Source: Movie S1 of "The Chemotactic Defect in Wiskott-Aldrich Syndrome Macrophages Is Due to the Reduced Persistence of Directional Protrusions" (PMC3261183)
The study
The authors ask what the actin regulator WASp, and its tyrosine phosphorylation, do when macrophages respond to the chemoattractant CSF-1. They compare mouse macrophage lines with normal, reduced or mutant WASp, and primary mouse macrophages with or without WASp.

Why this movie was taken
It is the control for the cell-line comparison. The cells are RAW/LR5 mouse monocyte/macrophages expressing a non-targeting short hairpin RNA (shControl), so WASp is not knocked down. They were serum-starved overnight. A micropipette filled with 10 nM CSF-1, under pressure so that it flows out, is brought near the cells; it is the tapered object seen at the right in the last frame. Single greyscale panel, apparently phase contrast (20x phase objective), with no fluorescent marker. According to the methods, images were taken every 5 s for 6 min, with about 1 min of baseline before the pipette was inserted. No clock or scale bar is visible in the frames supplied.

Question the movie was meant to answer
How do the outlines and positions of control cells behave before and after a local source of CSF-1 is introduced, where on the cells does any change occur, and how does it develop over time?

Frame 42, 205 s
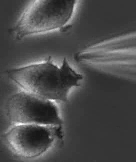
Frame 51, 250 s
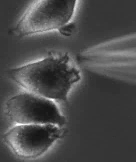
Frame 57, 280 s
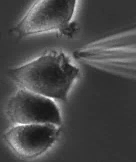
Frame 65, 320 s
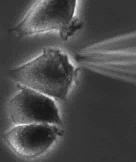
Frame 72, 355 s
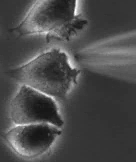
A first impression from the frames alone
The membrane closest to the CSF-1 source becomes the quiet part of the front. Seen: this cell ruffles first at its source-facing shoulder. From about 280 s a bright halo reappears on the edge opposite the tip. By 330-355 s this edge is smooth, steep and slightly concave, while dark ruffles persist on both sides of it. The notes describe plateau and knot but not this gap. Known: activated CSF-1R is internalised and its signalling declines. Inference: receptors may be saturated or downregulated where dose is highest, so protrusion moves to flanks where the gradient is still readable. Alternatives are outflow pressure, contact or near-contact with the pipette, or membrane tension between two strong protrusions.

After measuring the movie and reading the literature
Ruffling stops early beside the CSF-1 pipette
In one macrophage, the edge nearest a growth-factor pipette ruffled for about one to two minutes and then became smooth while its neighbours stayed active, but a far edge of the same cell also fell quiet and the cause cannot be told from this movie.

Tests that would decide the cause (a buffer-only or withdrawn pipette, a lower dose, a receptor or Rac reporter, many cells) cannot be run on these movies. What follows is one cell: 1 of 3 responding cells in S1, and 1 of 5 testable cells in S1, S2 and S4.

Seen. Before CSF-1 the upper right margin of the uppermost cluster cell is smooth with a bright halo. Ruffling starts at the right-hand corner at 120-135 s, then spreads up the margin, reaching the part facing the tip at about 165 s and the top at about 225 s. By 205 s two horns flank a straight or concave stretch. That stretch becomes smooth: movement falls from 0.76 px/frame (205-275 s) to 0.17 (280-355 s) while neighbours stay at 0.67-0.78, and the halo returns towards its resting level. This holds for four tracing settings, including one without temporal smoothing. The smoothest sector lies within about 10 degrees of the tip bearing.

Corrections. The edge is not withdrawn; it stays about 10 px beyond its starting line. The halo first returns at 210-220 s, not 280 s. The tip-facing edge is not the only quiet one: the lower right margin, 24-27 px away, also goes quiet.

Untested. Receptor downregulation predicts that ruffling is shortest close to the source. The evidence is mixed. Against it, the far right edge stopped after 120-125 s, against 95-112 s near the tip, and the persistent knot is only slightly farther from the tip than the quiet edge. For it, ruffled time and late movement rise weakly with distance, depending on threshold. I therefore cannot tell, and I rate it at about 15%. Outflow pressure and tension between two protrusions are as open, though the same edge advanced under that flow. The best reading, about 50%, is finite-lived ruffling spreading along the margin; the order of onset could also come from spreading CSF-1.

Other movies. S4, by eye, keeps ruffles on the pipette-facing side. S2 smooths over the whole pipette-facing side, which fits the retraction reported for WASp knockdown. S3 and S5 do not test it.

Literature. The source paper plots one line of this movie as a plateauing protrusion (Fig 2) and counts duration and retraction, not activity along the front. Travelling, refractory protrusions and quiet tips between split pseudopods are known in other cells. What is left as new is a description of one CSF-1-stimulated macrophage.

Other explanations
1. Local CSF-1R saturation/downregulation (about 15%). For: smoothest sector at the tip bearing; weak positive distance trends. Against: the far right edge, over twice as far away, also goes quiet after nearly the same time; the knot at -15 deg is only 2-3 px farther from the tip than the quiet edge yet stays active longest; S4 pipette-facing ruffles persist. Decisive tests (receptor or Rac reporter, lower dose, buffer-only or withdrawn pipette) cannot be run here.
2. Outflow pressure or near-contact (about 15%). For: concave edge, closest to the tip. Against: the same edge advanced about 10 px and ruffled under the same flow without being pushed back. No buffer-only pipette.
3. Tension or actin competition between two protrusions (about 15%). For: a straight or concave chord between two horns from about 205 s. No direct measure.
4. Optical: dorsal folding of ruffles or pipette glow (about 5%). Background beside the gap rose from 62 to 90, in a patch that includes halo; geometry is smooth in single frames.

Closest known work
Nearest opened: PMC3261183 (source): same assay; protrusion persistence and retraction per protrusion. Left as new: where along one cell's front ruffling stops.
PMC3914813 (passages opened): excitable transient lamellipodia with a refractory period, and a review of lateral edge waves and bulges that split. Same: finite-lived activity travelling along a margin. Differs: no macrophages, no point CSF-1 source.
PMC2729408 (passages opened): Dictyostelium pseudopods split left and right; a new pseudopod is rare at the present tip because of an endogenous inhibitor, though steep gradients override it. Same: a quiet tip with flanking protrusions. Differs: cell type and attractant.
PMC8942371 (only abstract passage returned): finite protrusion lifetime and Rac1/RhoA; no attractant source.
PMC5902610 and PMC3355119: not opened, search text only.

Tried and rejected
My first version called the near and far ruffling times similar and the dose idea not supported; the sensitivity run showed a weak, threshold-dependent rise of ruffled time with distance, so this was changed to cannot tell. First tip tracking locked onto the cell ruffle and was replaced. A temporal activity map was unusable as a quietness measure: the bright halo edge near the flickering tip gave high variance though the outline was still. Top-cell knot distance uses a fixed dark threshold and is approximate. Searches for local CSF-1R desensitisation or saturation at a micropipette found nothing matching.

